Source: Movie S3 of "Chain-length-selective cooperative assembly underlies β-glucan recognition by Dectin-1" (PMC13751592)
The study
The authors use mass spectrometry, flow-induced dispersion analysis, high-speed atomic force microscopy (HS-AFM) and crosslinking to ask how Dectin-1, an innate immune receptor, recognises β-glucans. The protein is the purified recombinant mouse lectin domain; there are no cells.

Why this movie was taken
It is a close-up of the protein with laminarin, a short β-1,3-glucan. Laminarin (100 μM) was first adsorbed on mica in PBS (pH 7.4) at room temperature, then Dectin-1 was added (0.3 μM final). Laminarin alone appears in the paper as rods about 10 nm long and 1.3 nm high; the matching figure is said to show four laminarin chains. There is no fluorescent label: this is a single-panel topography image in a brown-to-white scale, where brighter normally means higher (no height scale is given). 0.15 s per frame, printed clock 0.00 to 37.65 s. Scale bar 15 nm.

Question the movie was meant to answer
How do Dectin-1 molecules behave on laminarin chains over time, and does this depend on whether other Dectin-1 molecules are next to them?

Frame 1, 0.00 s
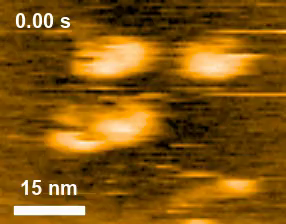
Dectin-1 is a C-type lectin-like receptor with which macrophages, dendritic cells and neutrophils sense fungal walls. Its extracellular lectin domain binds β-1,3-glucan without needing calcium, through a shallow surface site that includes a tryptophan and a histidine. In cells, particulate glucan gathers receptors into clusters that drive Syk signalling through their cytoplasmic tails. Here only the lectin domain is present, so any grouping must come from the domain, the glucan or the mica, with no membrane or signalling machinery involved. Each domain is only a few nanometres across, so a 10 nm laminarin rod could plausibly hold more than one. The movie can test whether domains with neighbours stay on the chain longer than lone ones.

Dectin-1 has probably already bound, since several tall bodies stand on the mica at clock zero. Two compact ones, about 15 nm wide including tip broadening, lie side by side, and the upper left one looks faintly lobed. Below it, a roughly 20 nm assembly has at least two lobes, suggesting adjacent domains. Toward the lower right, a lower, fainter strip with one high end could be laminarin carrying a single domain. Height alone cannot separate protein from sugar or count domains, and one frame cannot show binding or release.

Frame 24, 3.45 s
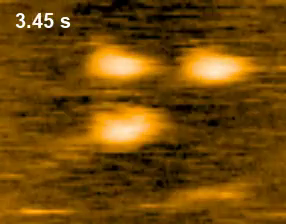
Dectin-1 is exchanging at some sites on laminarin and holding at others. The high end of the lower right strip is empty by 0.15 s and leaves a low, slanted rod that stays in place, which strengthens the earlier reading of a lone domain on laminarin that has now released. A small body touches the opposite end at 0.15 s and again at 2.40 s, and others return to the high end near 2.0 s and at 3.30 s, each for one or two frames. The bare glucan therefore still captures protein, but lone domains probably stay 0.3 s or less.

In the lower left assembly, the outer lobe is gone by 0.15 s, a streak at 0.60 s, back at 0.75, 1.20 and 1.50 s, and about 12 nm from the main body at 2.25 s, with a faint low strip in its place between visits. This is probably glucan with a stable occupied end and a weakly held outer site. Each return could be capture from solution or a domain hopping along the chain; tip pushing could contribute.

The three main bodies persist, though the upper left one thins to a low, narrow body at 3.15 s and recovers by 3.30 s, perhaps by losing and regaining a domain.

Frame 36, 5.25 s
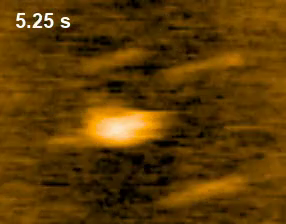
Dectin-1 has now let go of two more chains, and the laminarin stays behind. The upper right complex is still at full height at 4.80 s, but at 4.95 s only a low, slanted rod remains, so its protein left within about 0.15 s, either as one unit or as domains in quick succession. A small body touches one end of that rod at 5.10 s and is gone at 5.25 s, probably a lone domain.

The upper left complex comes apart with a recovery on the way. It is reduced to streaks at 4.20 s, is back with a second lobe at 4.35 and 4.50 s, turns ragged at 4.65 s, leaves one small remnant at 4.95 s, and the rod is bare at 5.25 s. Domains are therefore probably lost and recaptured before the last one releases, and grouping does not make loss one-way.

Since the rods stay put, the protein–glucan contact broke, not the adsorption of sugar to mica. Three bare rods plus one occupied chain match the four expected laminarins.

The lower left complex, the broadest, persists while its outer site fills for one frame at 4.05 s and briefly near 4.95 s. Mutual stabilisation by neighbours could explain its hold, but it is a single case, and tip force may have hastened the nearly simultaneous losses.

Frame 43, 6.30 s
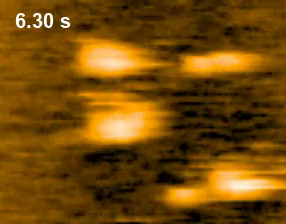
Dectin-1 is now reloading all three bare laminarins, so the glucan kept its binding sites after the protein left. The first arrivals are small and short-lived. One body sits at the lower end of the upper left rod from 5.40 s and is only a streak by 5.70 s, while another lands on the upper right rod at 5.55 s and is gone by 5.70 s. These are probably lone domains, weakly held.

Larger occupancy follows. The upper right chain gains a full-sized body within one frame, between 5.70 and 5.85 s, but holds it poorly: it is split into two lobes at 6.00 s, a low streak at 6.15 s, and two-lobed again at 6.30 s. The upper left chain goes from faint streaks to a full-sized body between 6.00 and 6.15 s and keeps it at 6.30 s. Both fast arrivals fit several domains landing in quick succession or a preformed cluster. The lower right chain gains one body at its high end by 6.00 s, is swept by a low streak at 6.15 s, and has two bodies at 6.30 s.

The lower left complex persists throughout. Neighbours may favour retention, but the upper right group's collapse within 0.3 s shows that grouping alone does not guarantee it.

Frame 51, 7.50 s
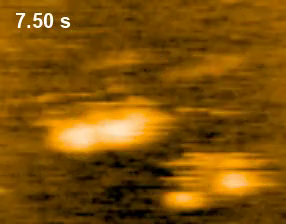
Dectin-1 is sorting into stable and unstable occupancy: the lower left laminarin gains protein while the other three keep cycling. Its main complex never leaves. The outer site is filled at 6.45 s, reduced to a streak at 6.75 s and low at 6.90 s, then carries a large lobe pressed against the main body at 7.05, 7.35 and 7.50 s. A small extra lobe beside it at 7.35 s is gone at 7.50 s. A domain landing next to bound neighbours may be held by contacts with them, though a better-exposed stretch of glucan would look the same.

The lower right pair vanishes between 6.30 and 6.45 s, then reloads from 6.90 s. A gap crossing its body at 6.90 s suggests exchange faster than one frame, or tip displacement. The upper right chain empties, refills and empties again. The upper left cluster holds through 7.05 s, shrinks by 7.35 s and leaves a bare rod at 7.50 s, again probably losing domains in steps. Grouping therefore seems to favour retention without ensuring it.

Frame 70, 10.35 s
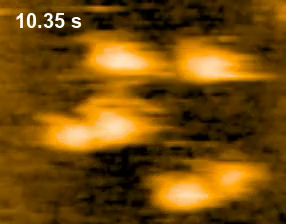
The neighbouring Dectin-1 domains on the lower left laminarin have settled into lasting co-occupancy, while the other three chains still cycle. Both large lobes are present at every moment from 7.50 to 10.35 s, although one of these sites was repeatedly losing its protein earlier. Lower material beside them changes shape, so looser domains probably exchange at the edge of a stable core. This is the best support so far for mutual stabilisation, though a favourable glucan conformation could still explain it.

The upper right chain shows the contrast. Separate bodies near its two ends at 7.95 s are reduced to one at 8.10 s and gone by 8.25 s, so sharing a chain without close contact may not be enough. The rod then stays bare for about a second before brief bodies at 9.30 and 9.60 s. The upper left chain is no steadier: its rod is bare at 8.10, 8.70, 9.60 and 9.90 s, with compact or ragged bodies between that last at most about 0.8 s. The lower right chain is never clear of protein; it alternates between ragged streaks and a body near its high end, which holds from 8.70 to 9.30 s, then regains two bodies by 9.90 s.

By 10.35 s all four chains are loaded, so repeated release has not exhausted their binding sites.

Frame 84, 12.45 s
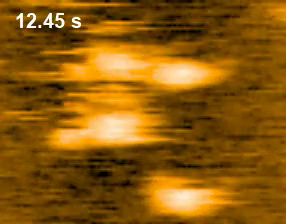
Dectin-1's stable pair on the lower left laminarin has now loosened, so the earlier "lasting" co-occupancy was long-lived rather than permanent. Both lobes hold through 11.55 s, then the outer one is smaller by 11.70 s and only a faint remnant at 12.15 s, while the main body stays. A low lobe is back at 12.45 s, probably a rebound or newly captured domain. The outer site therefore stayed filled for about 4.5 s, against less than a second in its early visits, which still fits retention by neighbours.

The lower right pair also outlasts its earlier episodes, then turns over abruptly. At 11.85 s the larger body has gone and only ragged protein remains toward the high end; at 12.00 s a full-sized body sits at the lower end again and the high end is empty. Release with rapid recapture, or domains hopping along the chain, could give this swap. The upper left chain keeps its body throughout.

The upper right chain still turns over: it leaves a bare rod at 11.25 and 11.40 s, is loaded by 11.70 s, is nearly empty at 12.00 s, and carries a body nearer the far end at 12.15 s that lies back toward the upper left chain at 12.45 s. Hopping or exchange between sites could explain this; streakier scanning by then makes tip pushing possible too.

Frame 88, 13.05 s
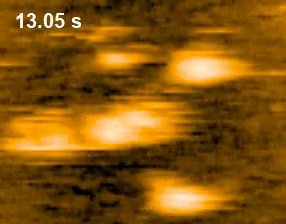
Dectin-1 is regrouping on the lower left laminarin while the upper left chain loses most of its protein. The outer lobe refills fully by 12.60 s, so the low lobe at 12.45 s was the start of a return. By 12.90 s the main body resolves into two touching lobes, which it keeps at 13.05 s, through either rearrangement or an added domain. The outer lobe then shrinks and smears outward, so its domains are probably moving or exchanging during the scan. The assembly now looks too long for one 10 nm rod, even with tip broadening, so my one-chain reading is doubtful; outer domains may sit on a second glucan or be held by other domains.

The upper left body shrinks by 12.75 s and is a faint remnant at 12.90 s, again suggesting stepwise release; a small body at 13.05 s may be one domain retained or recaptured. The upper right protein shifts several nanometres away from it between 12.60 and 12.75 s, by hopping, exchange or tip pushing. The lower right chain keeps its single body, so a neighbour is not essential for staying bound this long.

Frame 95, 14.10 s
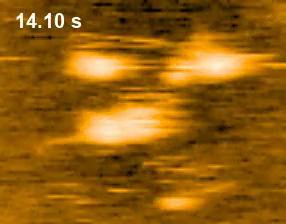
Dectin-1 is redistributing again: the upper left laminarin reloads, while the lower right chain finally loses its long-held body. On the upper left, small, shifting pieces at 13.20 s grow into a full-sized compact body by 13.80 s that then holds, probably as arriving domains join the first ones, though a cluster landing whole could look similar. The upper right chain carries two touching lobes from 13.35 s. The lobe facing the upper left chain is larger at first and the far one by 13.80 s, so domains probably hop or exchange between neighbouring sites.

The lower left outer protein shrinks to one compact body, visibly set apart from the main pair at 13.50 s, and is gone by 13.80 s, while the touching pair stays. That fits retention by close contact.

The lower right chain cuts the other way. A small partner comes and goes beside the main body, then between 13.95 and 14.10 s nearly everything leaves, exposing a faint slanted rod and a small remnant. A loosely held neighbour therefore did not protect it, though tip force could have contributed.

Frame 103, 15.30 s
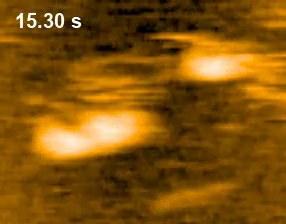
Dectin-1 is rebuilding the outer lobe of the lower left assembly while the upper left chain empties. The outer lobe starts as a small, low piece at 14.55 s, is compact and nearly separate by 14.85 s, and is large and touching the main body by 15.15 s. This fits one domain landing and others joining it. The main body loses its streaky far side meanwhile, so its touching pair has probably rearranged or lost a domain.

The upper left body collapses to scraps at 14.55 s, recovers by 14.70 s, then falls to faint streaks between 15.15 and 15.30 s. Low, changing material linked it to the lower left assembly just beforehand, perhaps mobile domains between chains, but this did not hold it. Such a fast loss could be a cluster leaving whole or tip displacement.

The upper right chain drops its smaller lobe by 14.55 s but keeps the other throughout. The lower right laminarin catches a compact body at its high end at 14.40 s and a larger one at its lower end at 15.00 s. Each is gone or only a streak one frame later and the rod is bare again at 15.30 s, consistent with weak retention of protein that arrives without neighbours.

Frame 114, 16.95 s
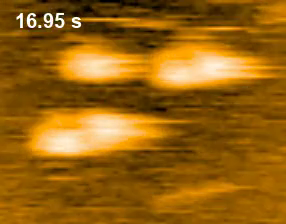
Dectin-1 keeps its closely packed pair on the lower left glucan while the upper left laminarin goes through two rapid loading cycles. The lower left lobes stay in contact at every moment I checked, although their edges change, so the rebuilt outer lobe has joined a lasting core. The upper left rod is bare at 15.60 s, carries a full-sized body at 15.90 s, only scraps at 16.20 s and almost nothing at 16.35 s. A small piece at 16.65 s precedes another full body at 16.95 s, probably one or a few domains that others joined.

The upper right chain holds its main body throughout, while a touching partner appears by 16.20 s, is gone by 16.65 s and returns large by 16.95 s. Contact therefore does not hold every partner, and this main body does not need a visible one, though it may itself contain several domains. The partner's first arrival coincides with loss from the upper left chain, so transfer is possible, but both later fill together.

The lower right rod again gets only a brief visitor, at 16.65 s. The matching side tails at 16.95 s are probably scanning lag, not moving protein.

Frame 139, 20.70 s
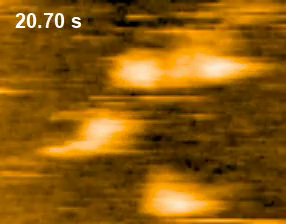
Dectin-1's balance has reversed: the lower left core is coming apart while the upper chains hold their protein. The closely packed lower left pair is intact through 18.00 s, but its outer domain is separating at 18.15 s, a streak at 18.30 s and gone by 18.45 s, so that core was long-lived, not locked. The main body then thins to a ragged streak at 19.05–19.20 s, recovers at 19.35 s as two small lobes, and the outer site fills at 19.50 and 19.95 s with losses between. Domains probably hop or exchange within this assembly, leaving fewer bound, though neighbours had held them for about 3 s.

The upper right touching pair, by contrast, persists through 20.10 s. The upper left body does too, without a touching neighbour, weakening any strict dependence on one.

Between 20.55 and 20.70 s that body's site empties and a similar compact body appears about 10 nm away, against the upper right assembly. No bare rod is left behind, although this laminarin was easy to see when empty before, so protein and glucan may have moved together; streaky scanning makes tip pushing possible.

The lower right laminarin reloads: a brief streak at 19.50 s, a one-frame body at its high end at 20.10 s, a bare rod at 20.25 s, then a full-sized body at the opposite end by 20.55 s, probably a new arrival.

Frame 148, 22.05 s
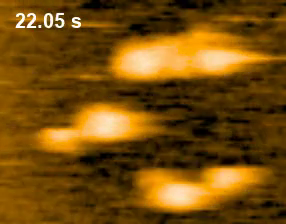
Dectin-1 is accumulating again: the upper group holds together while the two lower assemblies each gain a partner. The upper bodies stay joined by intermediate-height material at every moment I checked, so they look like one sustained cluster rather than a passing collision. I see no clear bare rod at the vacated upper left site, so the laminarin may have shifted along with its protein, which would make transfer between fixed chains less certain.

On the lower left, the ragged main body is compact by 21.00 s and then stays, with brief streakiness. Its outer site shows only faint or streaky material until 21.90 s, then a distinct small body at 22.05 s, probably a domain settling after short visits.

The lower right body holds its position throughout, largely without a tall partner. A streak passes near the opposite end at 21.00 s, but a body appears there only between 21.90 and 22.05 s. Single bodies can therefore persist for over a second, though each may contain several domains; whether the new neighbours prolong binding remains to be seen.

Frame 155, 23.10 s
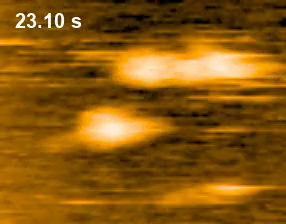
Dectin-1 is leaving the lower right laminarin in steps while the upper cluster holds and closes up. The new partners on both lower assemblies are gone by 22.20 s, so the outer domain on the lower left was another brief visitor and not settling, as I had suggested. A faint low strip remains there, probably bare glucan next to the occupied site.

The lower right main body outlasts its partner through 22.50 s, but by 22.80 s only the slanted rod is left. The glucan therefore stays adsorbed and the protein contact breaks. A low patch beside the rod at 22.95 s and a streak at its high end at 23.10 s are probably short-lived domains trying to rebind, or tip-dragged protein.

In the upper cluster, the gap between the two bodies is nearly as tall as they are from 22.50 s, perhaps because a domain has filled it or they have packed closer. Its persistence fits retention by neighbours, yet the lower left body also stays without a tall partner, so contact is not strictly required.

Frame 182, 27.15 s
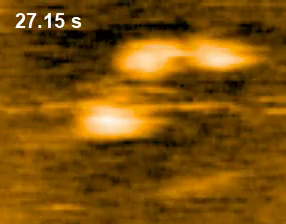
Dectin-1 is now split between long-lived holders and short visitors. The two bodies of the upper cluster are present at every moment, so this group has lasted more than 6 s. The bridge between them is less constant: it dips at 23.25 and 24.45 s, is nearly as tall as the bodies at 25.20 s, and is only a thin neck by 27.15 s. A middle domain probably exchanges or shifts while the end bodies stay bound, so continuous tight packing may not be needed.

The lower left main body also persists, but its outer site is visited over and over, near 23.85–24.15, 25.20, 26.25–26.40 and 26.85–27.00 s, and is empty between visits and again at 27.15 s. Each distinct stay lasts about half a second or less, so a bound neighbour does not ensure retention there.

The lower right laminarin is bare at 23.70 s, catches a small body at its high end at 24.00 s, and holds a full-sized body from 24.15 s to about 25 s before its rod is bare at 25.20 s. The small pieces that follow, including those at 25.95 and 26.25 s, each fade within a frame or two. Large arrivals therefore outlast small ones here; the large body may hold several domains, though tip force could shorten the smaller visits.

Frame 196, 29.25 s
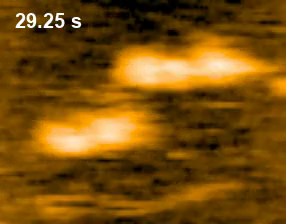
Dectin-1 is filling in the gap in the upper cluster, which becomes a row of three touching lobes while both end bodies stay bound. The thin neck still seen at 27.45 s thickens by 27.75 s and is a distinct middle lobe by 27.90 s. The middle stays raised afterwards, lower at 28.95 s and clearest beside the left body at 29.25 s. A domain has probably landed between two bound ones and been held there, though one sliding inward from an end body would look similar. The cluster has now lasted more than 8 s, the strongest case yet for retention by neighbours.

The lower left main body also holds. Its outer site has a small visitor at 27.90 s and a full lobe at 28.05 s, is empty at 28.20 and 28.35 s, carries streaky, split pieces from 28.65 s, and has a distinct lobe at 29.10 s that touches the main body by 29.25 s. Repeated short captures probably precede the larger occupancy.

The lower right laminarin carries a lone body at its lower end at 27.45 s, a smaller one at 27.60 s, and another at its high end at 28.05 s, with only its rod by 28.20 s. A small piece at 28.95 s is also gone by 29.10 s, again fitting weak retention without neighbours.

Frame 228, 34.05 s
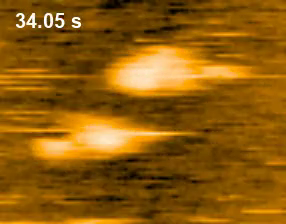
Dectin-1 stays clustered on the upper glucan while its domains rearrange inside the group, and the lower right laminarin itself disappears. Protein occupies the upper cluster at every moment, for more than 13 s in all. The middle lobe is pitted at 30.15 s and merges with the left body by 30.90 s. Near 31.95 s the far-end body draws in and the row shortens from about 28 to 23 nm. It is very compact at 32.85 s, extends with a ragged middle and smaller far end at 33.30 s, and is broad at the left with only a thin far end at 34.05 s. Domains are probably shifting inward or exchanging while neighbours hold the group, so the far-end body I called bound looks less secure.

On the lower left, the outer lobe touches the main body through 31.05 s, is gone at 31.20 s, leaves a faint strip at 31.65 s, and is back from 31.95 s, faint only near 32.25 s. The main body never leaves.

The lower right laminarin still takes brief high-end visitors, at 32.25 s and at 32.70–32.85 s. Its rod shows faintly at 33.00 s but is absent from 33.15 s on, so the glucan was displaced or desorbed. The visitor or the tip may have dragged it off the mica; either way, that chain's binding sites are gone from the field.

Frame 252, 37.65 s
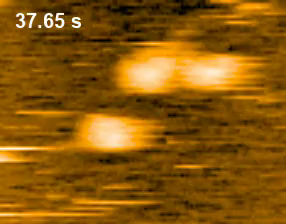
Dectin-1 finally releases the lower left laminarin, then rebinds it almost at once, while the upper cluster stays bound to the end. The lower left outer lobe shrinks to a streak at 34.65 s and is gone by 34.80 s. The main body stays alone at full size through 35.55 s, is cut into streaks at 35.70 s, and is gone at 35.85 s, exposing a low, slanted strip about 20 nm long, so glucan lay beneath it and stayed. A body is back by 36.00 s, compact by 36.15 s, and remains. The site was therefore empty for only about 0.3 s or less. Loss about a second after the partner left fits retention by neighbours, but the new body then stays with only one-frame visitors beside it, at 36.75 and 37.50 s, so lasting contact is not required.

Streaky material appears away from this site at 35.70 s, then a large body, slightly taller than the bound ones, shifts from frame to frame between 35.85 and 37.50 s. It is probably a loosely held protein cluster moving over the mica. It could include the displaced complex, and tip force or collision could have caused the release.

The upper cluster regains a far lobe by 34.65 s, compacts at 36.45 s, and is two-lobed again. Its roughly 17 s of continuity, despite internal rearrangement, supports neighbour-assisted retention, though glucan arrangement remains an alternative.

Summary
Dectin-1's lectin domain binds laminarin reversibly, while the glucan mostly stays on the mica and can be reloaded. At 0.00 s tall protein bodies occupy the chains. By 5.25 s three are bare rods, and all three reload by 6.30 s. Release and rebinding then continue, often in visits of one or two frames (0.15–0.3 s) and sometimes apparently in steps.

The lower left assembly is the steadiest. Its main body is present in every frame through 35.70 s, missing at 35.85 s and back by 36.00 s. Its outer site fills and empties many times, but holds a lobe for about 4.5 s (7.05–11.55 s), about 3 s (15.15–18.15 s), about 2 s (29.25–31.05 s) and again for most of 31.95–34.50 s. The lower right laminarin is bare for long stretches (15.30 s), though it twice keeps a mostly single body for about 2 s (12.00–13.95 and 20.55–22.50 s). From 20.70 s, protein beside the upper right chain forms a cluster that rearranges internally but lasts about 17 s, to the end. The lower right rod itself is gone from 33.15 s, so sugar as well as protein can leave.

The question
Partly. Dectin-1 clearly turns over on laminarin: the upper chains are occupied at 0.00 s and bare at 7.50 s, and the lower right rod is bare at 15.30 s. Larger groups stay longer. On the other three chains (the upper two counted before they merged), 23 of 41 occupancies lasted 0.3 s or less, with a footprint near 20 nm², while the 11 lasting over 1 s covered about 56 nm². Long-lived "single" bodies are therefore probably several domains, which fits stabilisation by neighbours, as do the touching lower left lobes (7.50, 15.30 s) and the upper cluster (23.10–37.65 s). But a bound neighbour is not enough: 21 of 28 fillings of the lower left outer site, beside an occupied main site, lasted 0.3 s or less. Nor is a tall separate partner required (23.10 s). Footprints include tip broadening, and a body leaving mid-scan looks smaller. Only four chains are seen, and glucan arrangement or tip force could produce similar differences. The movie shows an association, not its cause.

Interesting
First, the lower left outer site refills repeatedly in nearly the same place, often within half a second. This could mean a preferred glucan segment, or local recapture of domains from the neighbouring body. The refilling is clear, the mechanism uncertain. Varying protein concentration would help: capture from solution should speed up, hopping much less.

Second, between 20.55 and 20.70 s the upper left body is replaced by a similar one about 10 nm away against the upper right assembly, and the rod that was visible there when empty (7.50, 15.60 s) is not seen again. Dectin-1 may bridge glucan chains and draw them together; tip pushing is a serious alternative, made more likely by the later loss of the lower right rod. Confidence is moderate that glucan moved, low on why. Lower force, other scan directions and labelled or longer glucans could test it.

Third, full-sized bodies sometimes appear within one frame (5.70–5.85, 6.00–6.15 s), while others grow or shrink in pieces (13.20–13.80 s). Both preformed clusters and single-domain addition are possible; confidence is moderate that loading varies, low on stoichiometry. Faster imaging, calibrated volumes and mass photometry of the stock could separate them.

